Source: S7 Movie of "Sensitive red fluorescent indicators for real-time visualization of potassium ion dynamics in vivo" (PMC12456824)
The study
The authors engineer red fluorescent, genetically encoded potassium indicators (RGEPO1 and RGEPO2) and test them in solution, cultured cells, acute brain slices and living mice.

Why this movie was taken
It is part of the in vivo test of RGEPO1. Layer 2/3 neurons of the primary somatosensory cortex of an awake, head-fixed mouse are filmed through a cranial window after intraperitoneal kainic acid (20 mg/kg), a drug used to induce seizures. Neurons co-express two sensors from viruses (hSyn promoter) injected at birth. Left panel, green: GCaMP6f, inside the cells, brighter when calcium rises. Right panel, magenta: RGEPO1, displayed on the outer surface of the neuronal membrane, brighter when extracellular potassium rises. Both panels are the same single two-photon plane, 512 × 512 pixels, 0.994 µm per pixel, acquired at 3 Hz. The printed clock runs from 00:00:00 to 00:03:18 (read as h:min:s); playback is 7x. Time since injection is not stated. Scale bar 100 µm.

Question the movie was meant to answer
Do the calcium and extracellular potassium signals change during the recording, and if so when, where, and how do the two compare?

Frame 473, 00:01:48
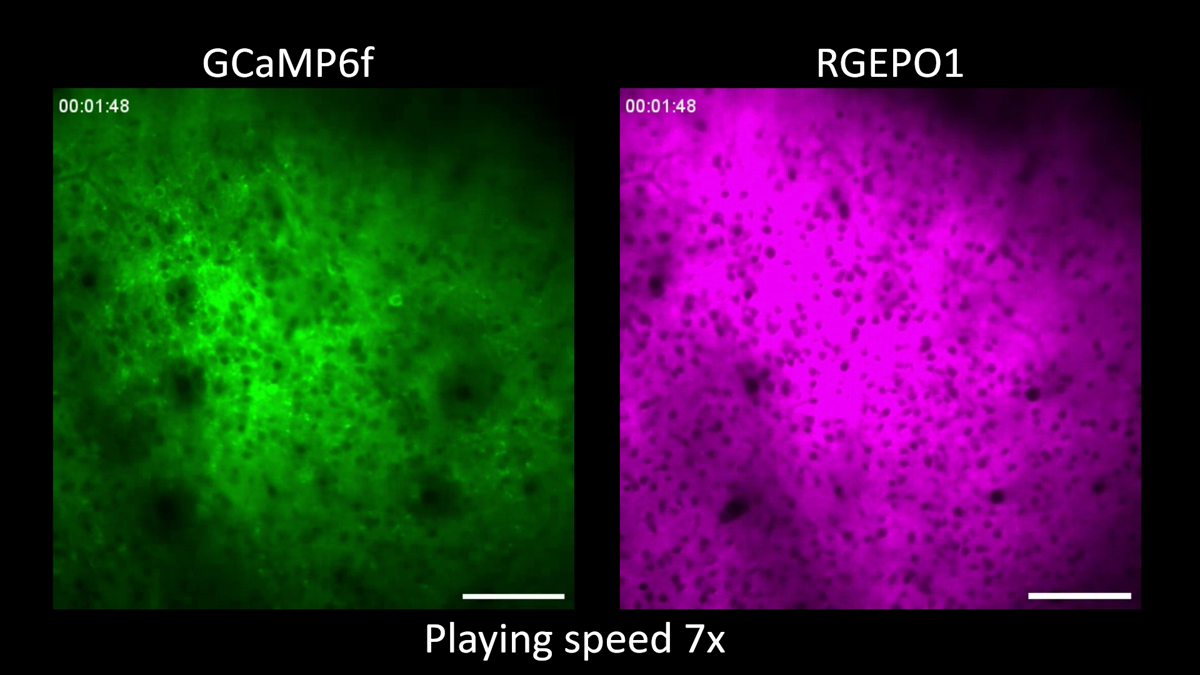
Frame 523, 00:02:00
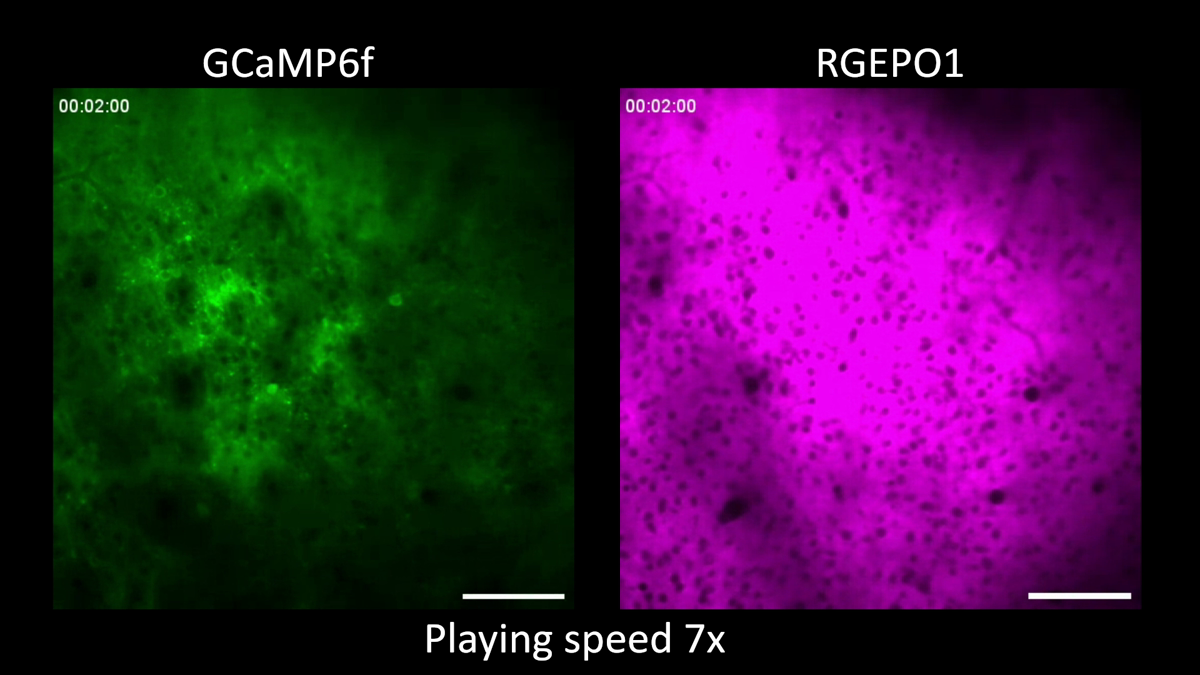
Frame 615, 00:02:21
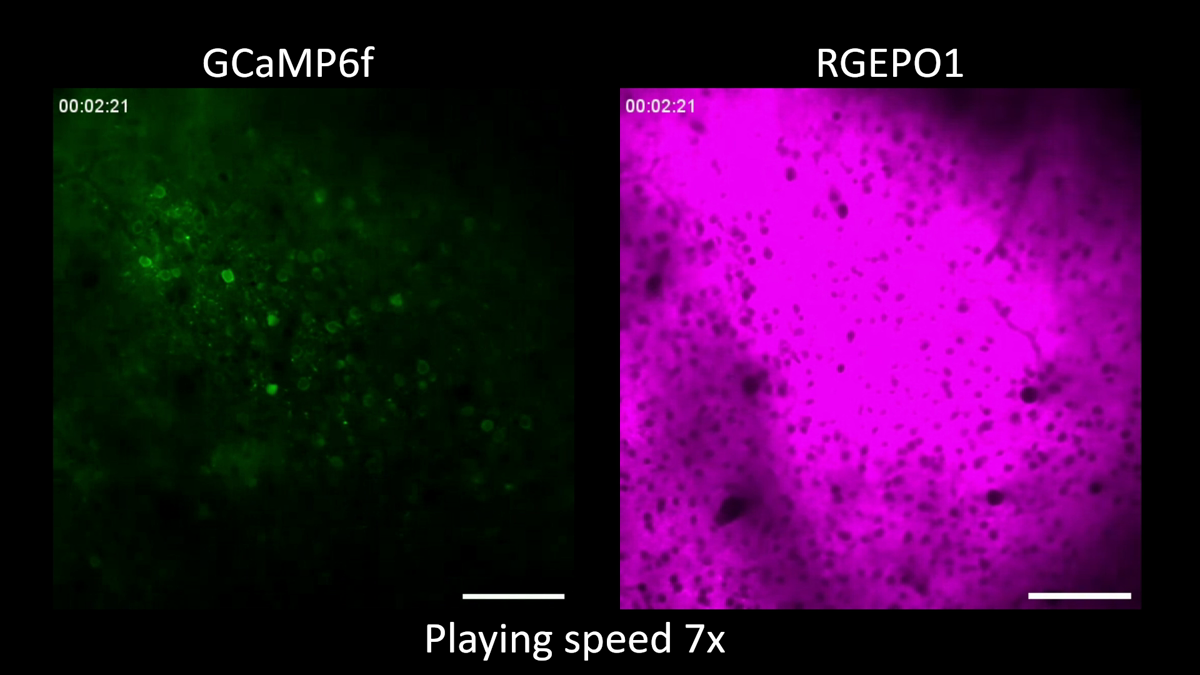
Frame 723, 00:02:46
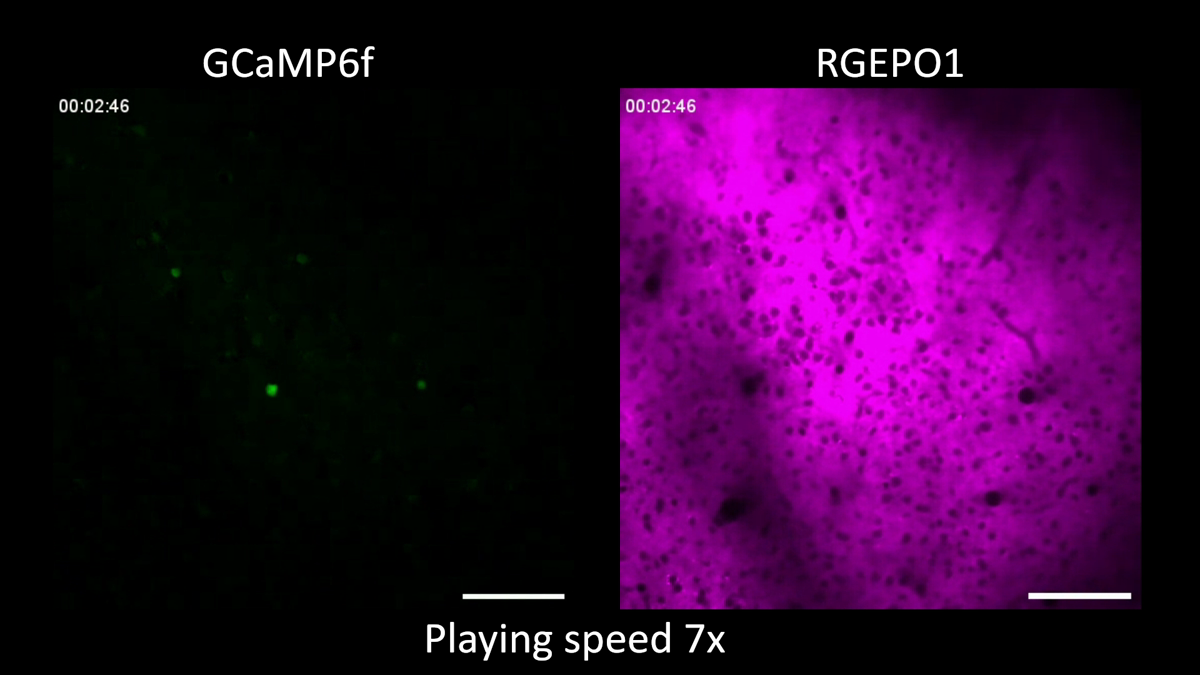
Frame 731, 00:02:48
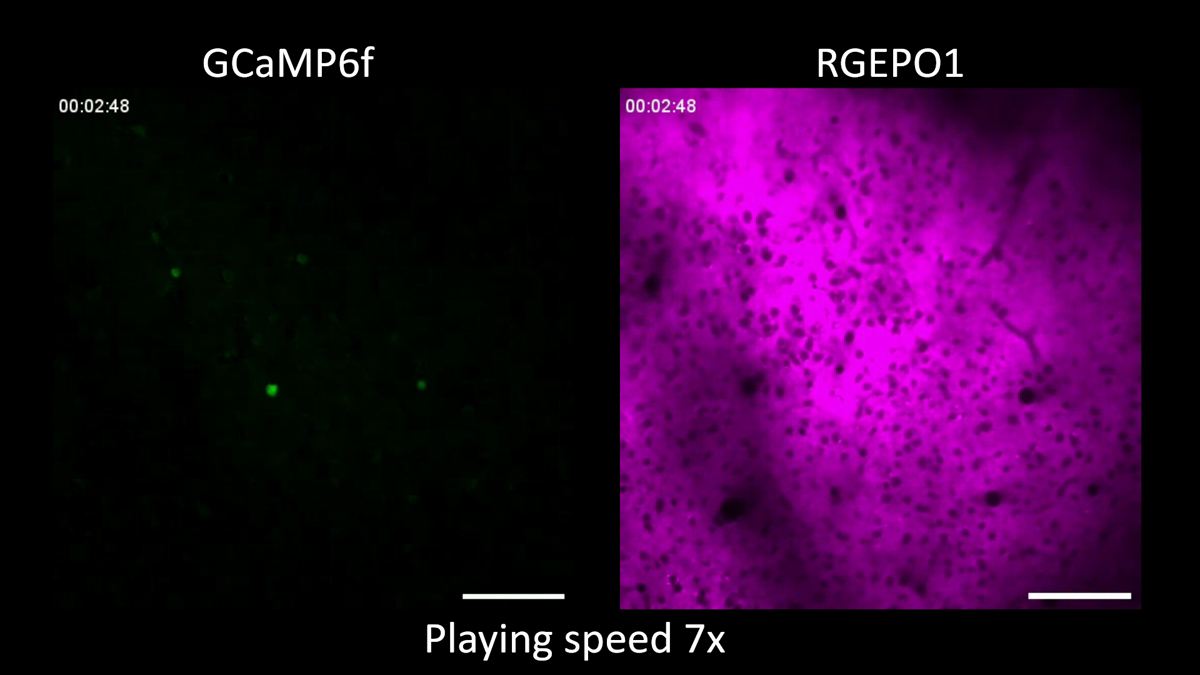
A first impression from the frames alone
Extracellular potassium signal has a small crest with the wave, then a larger, slower hump that peaks about a minute later. Seen: RGEPO1 rises about 20-30% with the front, partly falls within seconds, then climbs to about 1.8 times its start by 2:21-2:25, when neuropil calcium has mostly gone, and returns near its start by about 3:14. Established: in textbook spreading depolarization the largest potassium rise comes with the depolarization and then clears. Here the later phase is larger. Inference: this could be real late accumulation (pump failure from poor oxygen supply, shrunken extracellular space, efflux from depolarized neurites). Alternatively the sensor may under-report the crest (kinetics, saturation, quenching by the pH shift) or over-report the later phase (pH, packing of swollen membranes, less blood absorption). Both possibilities matter for a new sensor.

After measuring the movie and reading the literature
Potassium sensor peaks a minute after the wave
In one mouse, a potassium sensor gave a small rise as a post-seizure wave crossed the cortex and a roughly four times larger rise about a minute later; the paper plots this trace without discussing it, and the data cannot tell late potassium from a sensor that under-reads the early part.

First, what is missing. No test here can separate potassium from pH or tissue effects: I found no potassium-insensitive control, pH measurement or electrode in the paper passages and supplements I read. The one quantitative test of the paper's own account, slow sensor kinetics, came out against kinetics alone.

What is seen, in one event in one mouse: a seizure is followed by a spreading depolarization whose calcium front crosses at about 3.4 mm/min, with the red front on top of it. RGEPO1 rises 19% with the wave, pauses, then climbs to 1.79 times baseline at 2:20 and returns to 1.04 by 3:17. All 46 unsaturated tiles peak late, at 114-150 s, 40 of them at 135-150 s. A distinct crest followed by a fall passes a strict test in 14 of 46, and a codec step at 84 s blurs its size. In 73 of 77 finer tiles red peaks after calcium has half recovered, by a median 19 s.

Simple artefacts fit poorly. Baseline structure is found again after registration. Bleed-through is absent in the seizure, where the same test detects 15% synthetic bleed, although a small slope remains at the front. Two measurable vessels of three narrow most at 100-110 s, not when red peaks. The intracellular sensor in S8 halves over about 48 s, against a shared brightening. But the rise is proportional to baseline brightness, as any gain change would be, so a tissue effect is kept at about 20%.

Is potassium late? I cannot tell. RGEPO1 binds slowly, but a calcium-length potassium pulse passed through that curve rises too early and falls too soon. Red starts with green rather than after it, and RGEPO2, slower in vitro, moved most of its way within 5 s. Either potassium outlasts calcium or something holds the early signal down. Acid could, given pKa values of 7.36 and 8.55, but that is inference. I favour sustained potassium with an under-read early phase (about 50%) over a true second maximum (about 12-15%).

The paper already plots this. S31A shows the small bump and larger peak about 60 s later; the other mouse in Fig 7C has one peak after about 27 s. So a late peak occurs in 2 of 2 mice and the separate crest in 1 of 2. The text passages I read describe one wave and slow kinetics. What remains is a caution: RGEPO1 time courses during spreading depolarization should not be read as potassium concentration without pH and electrode controls.

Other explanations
1. True late accumulation (potassium higher at +60 s than at the front), about 15%. For: published kinetics do not account for the delay; 2 of 3 vessels narrow, to about 0.6 and 0.8 of baseline diameter, around 100-110 s (the first is probably exaggerated by a neighbouring shadow; the third unmeasurable), so poor supply is possible; oxygen not measured. Against: in 73 of 77 tiles green half-recovers while red still climbs; in spreading depolarization without ischaemia potassium peaks with the depolarization (established knowledge); the second mouse peaks at 27 s.

2. Optical or tissue effect (blood absorption, membrane packing, focus), about 20%. For: no insensitive control; rise nearly proportional to baseline brightness (slope 1.55, r 0.95), as any gain change would give; tissue moves during the hump. Against blood absorption: narrowing is greatest at 100-110 s and diameters are 0.92-0.94 at 140 s when red peaks (2 vessels). Against a shared gain: RGEPO2 falls (another mouse); 1 of 3 bright green cells was trackable and is dimmer at the red peak (154 at 140 s, 205 at 195 s), its calcium uncontrolled. Membrane packing is untested.

3. Green bleed-through as the crest, about 10%. For: coarse red-green slope 0.14-0.20 in seizure and front, no lag; fine slope 0.08-0.11 at the front. Against: in the seizure hot pixels rise 33-35 green units but 0.1-0.6 red (slope -0.013 to 0.008), whereas 15% synthetic bleed is recovered as 0.137-0.158. Cannot make the hump.

4. Late alkaline shift, about 5%: untested; acid would be expected (established knowledge).

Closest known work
Nearest: PMC12456824 (source, opened), which plots this trace in S31A. Left as new: only the description of the two phases and the delay, and the check that Fig 3G kinetics do not account for them.
PMC11318408 (opened, passages): double-barrel potassium electrodes in rat slices during SD; median rise 22.6 mM, DC shift median 43 s; isoflurane prolongs clearance. Same: SD potassium rise with variable decay. Different: electrode, slice, no late second hump in the passages read.
PMC8047013 (opened, passages): mouse SD; calcium waves 35-51 s, 3-5 mm/min; potassium normalization. Same: calcium wave speed and duration. Different: no late hump in the passages read.
PMC11178854 (opened, passages): intracellular potassium sensor in mouse periinfarct depolarizations, read by lifetime because blood flow confounds intensity.
PMC8044138 (opened, passages): systemic kainate seizures culminate in SD; no potassium time course in the passages read.
Seen as abstract openings only: PMC7566700 (postictal arteriole constriction in awake mice), PMC5430878 (SD under ischaemia lowers tissue pH).
The search covered openly licensed papers only; older electrode studies were not reachable.

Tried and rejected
Sensor lag alone on a calcium-length potassium pulse: did not fit. Green bleed-through: rejected for the seizure phase with a synthetic positive control, not fully at the front, where a small fine-scale slope remains. Lasting focal-plane change: disfavoured. Blood absorption: timing mismatch in 2 of 3 vessels. Saturation: excluded by pixel choice. Codec steps: real, too small for the hump, but blur the dip. First bright-cell test hit the scale bar and was discarded; redone on 3 cells, 1 trackable. First S8 trace failed on cropping, redone. Third vessel too noisy. Not run: raw unsaturated data, S1 Data, pH, insensitive control.

